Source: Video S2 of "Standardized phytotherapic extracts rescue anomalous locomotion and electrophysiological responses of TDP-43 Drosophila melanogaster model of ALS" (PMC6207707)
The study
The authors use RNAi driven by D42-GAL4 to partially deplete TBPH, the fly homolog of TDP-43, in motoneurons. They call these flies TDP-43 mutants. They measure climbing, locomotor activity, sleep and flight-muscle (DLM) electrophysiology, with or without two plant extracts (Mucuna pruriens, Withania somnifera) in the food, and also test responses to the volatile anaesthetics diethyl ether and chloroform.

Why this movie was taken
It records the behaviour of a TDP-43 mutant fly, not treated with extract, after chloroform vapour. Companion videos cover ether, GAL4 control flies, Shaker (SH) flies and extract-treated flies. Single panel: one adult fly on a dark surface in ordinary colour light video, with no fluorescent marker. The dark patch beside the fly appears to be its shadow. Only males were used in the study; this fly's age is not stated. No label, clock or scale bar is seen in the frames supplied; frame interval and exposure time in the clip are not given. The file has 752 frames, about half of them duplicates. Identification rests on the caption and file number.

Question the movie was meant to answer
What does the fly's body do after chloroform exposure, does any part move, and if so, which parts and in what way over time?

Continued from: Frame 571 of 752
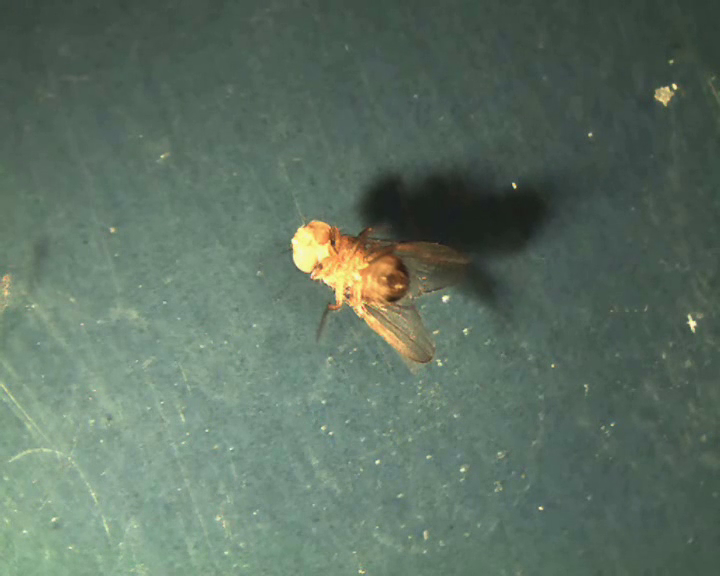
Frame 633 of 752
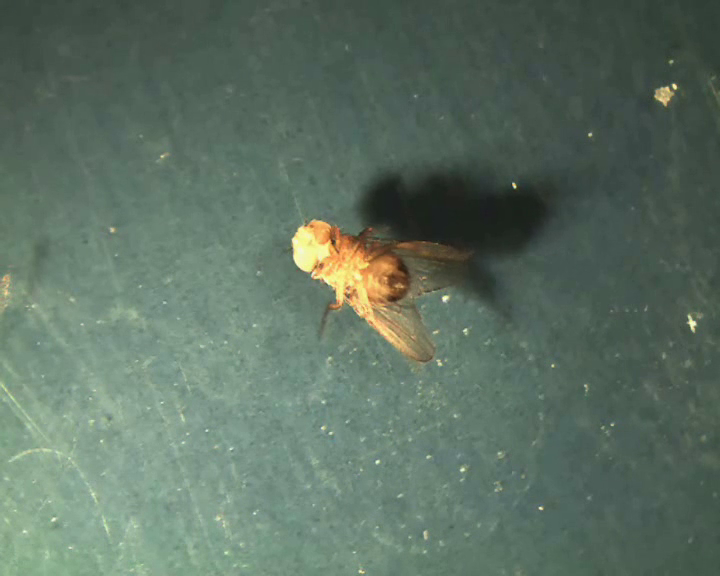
The quiet ends and the fly's motor system fires the leg-and-abdomen twitch again. The abdomen starts extending slightly at frame 587; at 593 the opposite leg swings its distal part about fifteen degrees tailward and blurs while its proximal bend holds, and the abdomen extends in the same step, peaking at 595. The leg then returns over the next six frames. So the two remain closely timed, with the abdomen reaching its peak just after the leg, as slower body-wall muscle might.

What follows shows how unequal the partnership is. The abdomen extends and draws back four more times, near 605, 613, 623 and 631, eight to ten frames apart, while the leg hardly moves. Abdominal motoneurons are therefore probably active more readily, with the leg joining only the stronger bursts. Ventilatory pumping could contribute to the smaller abdominal jerks.

The probable hind leg shifts longer over the nearby wing base at the end, perhaps extended. The shadow-side wing drops near 599 and then regains a crisper leading edge. The thorax does not roll: righting remains absent, and chloroform alone could still explain this.

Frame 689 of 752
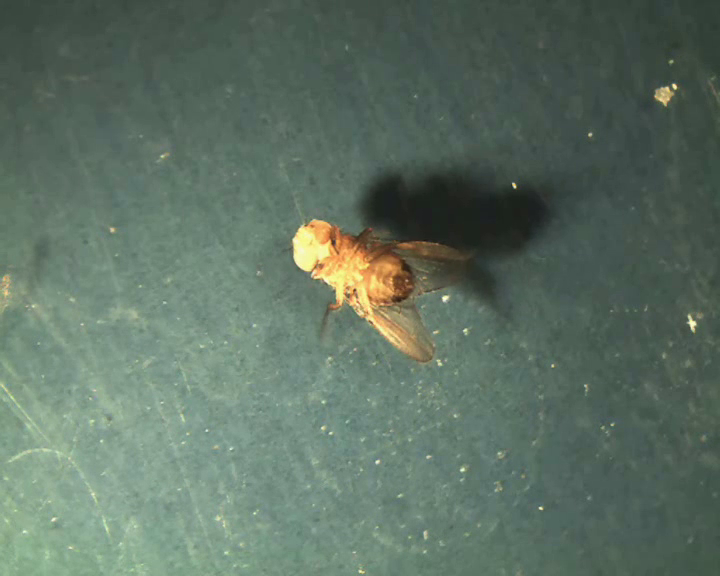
The fly's abdominal muscles drive this interval, and the legs join in part of the time. The abdomen extends tailward and draws in about five times, near frames 639, 653, 667, 677 and 687, at fairly even gaps of ten to fourteen frames, and is extended again at the end. Around 659 it draws in furthest, turning its dark tip toward the camera. Longitudinal and dorsoventral body-wall muscles probably contract and relax in turn. Abdominal pumping that ventilates the tracheae or moves hemolymph could produce such a series, but it would not by itself explain the leg.

The leg opposite the shadow swings its distal part tailward and blurs at about 639, again at 651 and more weakly at 663, close to abdominal extensions; in the last two jerks it stays nearly still. The probable hind leg, thrown tailward at 633-639, shortens slowly and is thrown out again at 685-687. The leg beside the shadow stays a stub. The shadow-side wing drops near 645 and recovers. Abdominal and leg output without righting still fits chloroform alone.

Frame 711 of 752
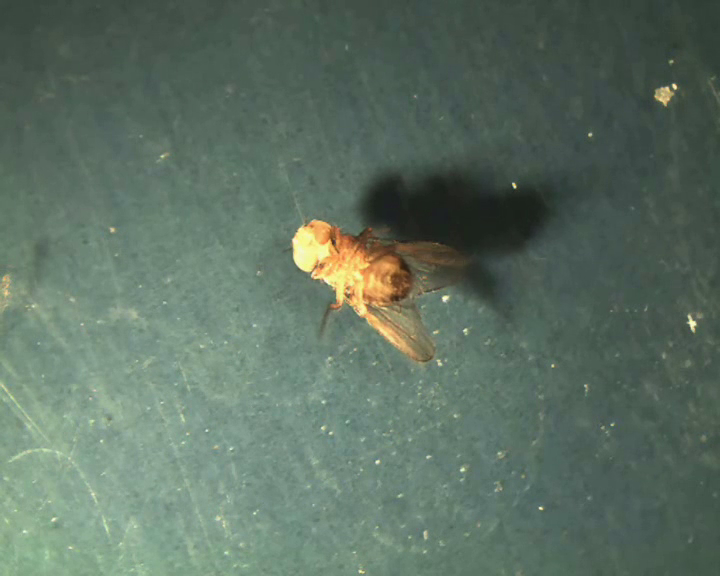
The fly's abdomen keeps up its jerks while the splayed leg stays quiet, and the shadow-side wing makes another sudden change. The abdomen draws in from its extension at frame 689, then extends again near 697 and 707, still about ten frames apart, so abdominal motoneurons can run without the leg opposite the shadow, which keeps its posture with a clearer distal part.

The shadow-side wing holds its bright leading edge until about 705-707, then quickly shows a softer edge and a broader, dimmer blade nearer the abdomen. Steering-muscle tension has probably dropped, an opposing muscle has rotated the hinge, or the wing has slipped. An abdominal extension coincides this time and could have pushed it. The blade moves once and begins to recover, which does not resemble a wingbeat.

The probable hind leg, thrown out at about 687, slides slowly back to a short stub over the opposite wing base, exposing more of the veins; this gradual return looks more like relaxation than a new contraction. Righting remains absent, and this patchy output still does not separate TBPH loss from chloroform's effects.

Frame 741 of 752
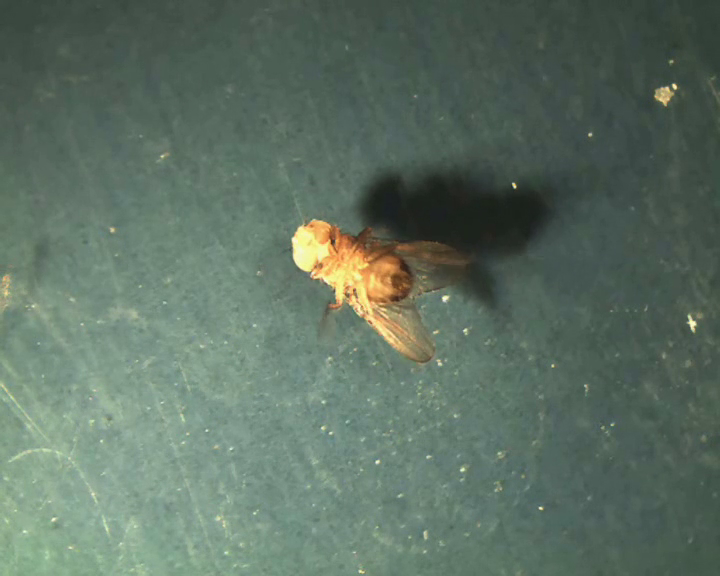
The fly's motor system gives one abdominal jerk, then holds nearly still, then recruits abdomen, leg, hind leg and wing almost together. At about frame 719-721 the abdomen extends and the thorax shifts very slightly, with little change in the splayed leg. Almost nothing moves from about 725 to 737. By 741 the abdomen is extending fast and the leg opposite the shadow blurs and fades distally while its proximal bend stays sharp, so its tibia and tarsus are probably moving quickly. The probable hind leg goes from a stub to a longer pale segment over the wing base.

The shadow-side wing shifts its blade at about 739 and casts a shorter, denser shadow, as its steering muscles or thoracic tension might produce; pressure from the abdomen is also possible.

This late coincidence again suggests intermittent drive shared across ventral-cord motoneurons, and follows a pause, as the frame 491 and 593 twitches did. The leg beside the shadow changes little and the thorax does not roll, so recruitment remains partial, righting absent and TBPH's contribution unresolved.

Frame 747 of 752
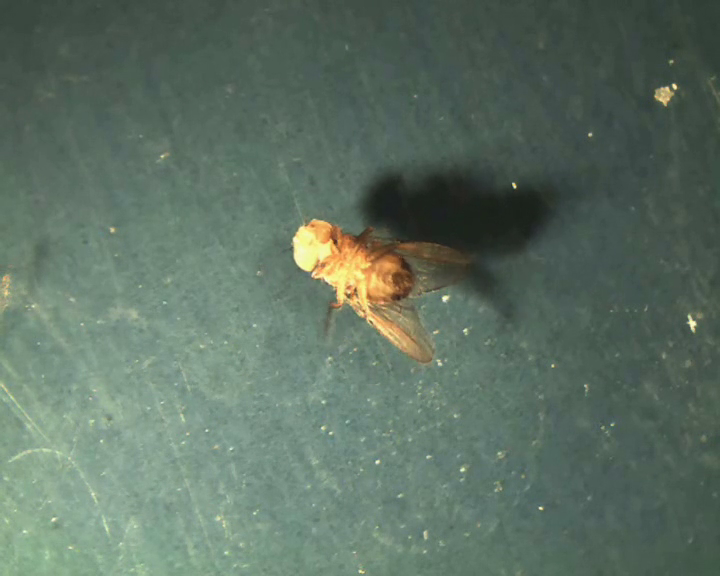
The fly's late twitch reaches its peak and begins to reverse within a few frames, so it was another brief burst and not the start of recovery. The leg opposite the shadow swings its blurred distal part about ten degrees tailward at frame 743, as the abdomen reaches one of its largest extensions. By 747 the abdomen has drawn most of the way in, and the leg has moved about halfway back and darkened while its proximal bend holds. The tibia and tarsus are probably slowing as opposing muscles or joint elasticity act.

As the abdomen draws in, the whole body slips slightly tailward, much as it did after the frame 491 twitch, so the burst again pushes on the ground without rolling the thorax. Both wings change tilt at the same time: the opposite wing shows a more solid front strip and a clearer rear blade, and the shadow-side wing's cast shadow lengthens again. Steering muscles could be engaged by the burst, but body and abdomen movement could also shift the wings.

The leg beside the shadow stays a stub. Neither wing beats, righting remains absent, and TBPH loss cannot be separated from chloroform alone.

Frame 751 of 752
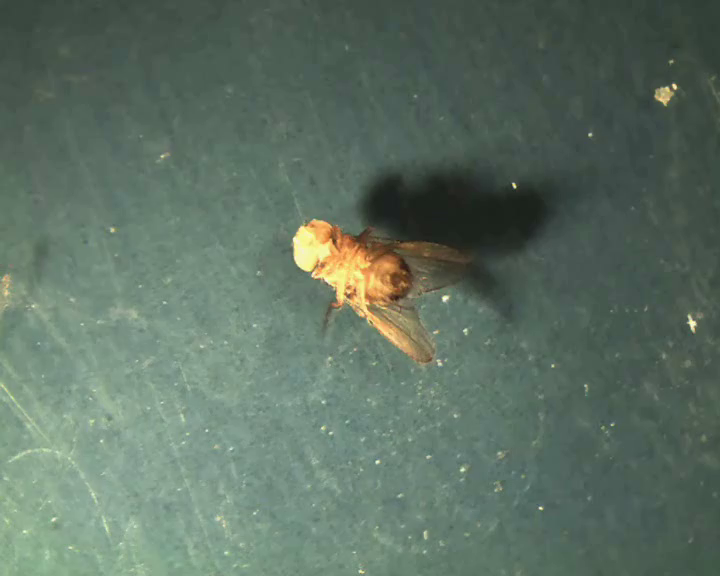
The fly's leg motor system settles after the late twitch, while its abdomen finishes drawing in. The leg opposite the shadow becomes darker and clearer distally with little further swing, so its tibia and tarsus have probably slowed as muscle force and joint elasticity come into balance. The abdomen turns its dark tip more toward the camera, as it did after the frame 491 jerk, probably through falling body-wall muscle tone. The opposite wing shows a clearer rear blade and vein, a slight tilt that steering muscles or abdominal pressure could cause; neither wing beats.

The clip ends with the fly still on its back. Over the whole recording its abdomen jerks about fifty times, typically ten to sixteen frames apart but with pauses. The opposite leg swings tailward with about a third of these jerks, and the head and thorax never move far. Motoneurons probably keep firing in brief shared bursts without the coordination that righting needs. The companion video of an SH (Shaker) fly after chloroform is nearly motionless for most of its length, so chloroform need not produce this in every fly; strain, dose and timing differ or are unstated, so a role for TBPH loss is supported but not proved.

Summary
Leg, wing and abdominal motoneurons in the ventral nerve cord normally turn sensory and descending input into coordinated stepping and righting. Volatile anaesthetics are known to depress those circuits. Here TBPH is partly depleted in motoneurons, and the fly stays on its back from frame 1 to 751, yet its muscles keep twitching.

The abdomen carries the steadiest output: it jerks tailward and draws back about fifty times, with a median gap of 14 frames (middle half 10 to 16). The longest pause runs from about 535 to 589. The leg opposite the shadow swings tailward at about nineteen moments, strongest near frames 69, 229, 491 and 593, and nearly always close to an abdominal jerk. The leg beside the shadow bends and reverses until about 87, then swings tailward into a stub by 89 and never regains its extended posture. The probable hind leg is thrown tailward and drifts slowly back, again and again. From frame 39 the shadow-side wing shows sudden drops and slower recoveries without a beat. Motoneurons probably fire in brief, partly shared bursts while righting circuits remain suppressed.

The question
The movie answers most of it. The fly is not limp: abdomen, legs and wings all move, while thorax and head shift by only about two per cent of body length, mainly after the strong twitches at 491 and 743. The movements are jerks with loose timing, neither a steady beat nor isolated accidents, and they continue to the end without clear decline. Rate in seconds cannot be given, because the frame interval is unknown and many frames are duplicates.

Chloroform alone need not cause this. In the companion SH (Shaker) chloroform video the fly repositions its legs until about frame 195, then is almost motionless for some 500 frames. That is one fly of another strain, with dose and time since exposure unknown. No GAL4 fly after chloroform is supplied, and GAL4 flies after ether still move their legs at times. TBPH loss is therefore a supported cause, not a proven one.

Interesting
Leg and abdomen share drive, but unequally. Of nineteen leg swings, fourteen begin within two frames of an abdominal jerk's onset, against about eight expected by chance, yet only about a third of abdominal jerks include the leg. One burst generator with a higher threshold for the leg would fit; abdominal pumping with occasional leg twitches is an alternative. In tbph mutant larvae, motor nerves give unrhythmic bursts poorly coordinated between segments, and restoring the calcium channel cacophony with D42-GAL4, the driver used here, rescues the pattern [PMC5692131]. TBPH-null flies also have less of the GABA-making enzyme GAD1 [PMC8455590]. Whether either applies in these adults is a guess; paired recordings from leg and abdominal nerves, with cacophony restored, would test it.

The shadow-side wing's sudden drops match abdominal jerks no more often than chance, which argues against the abdomen pushing it each time. Steering-muscle twitches or a slipping wing remain. Recording steering muscles and DLMs together would decide.

The legs' postures shift early and then hold. The leg beside the shadow changes at frame 89, and the opposite leg rests further tailward mainly after the frame 69 twitch, with only small later drift. Lasting flexor tone or passive resting where a twitch left them could explain this; leg-muscle recordings would separate the two.

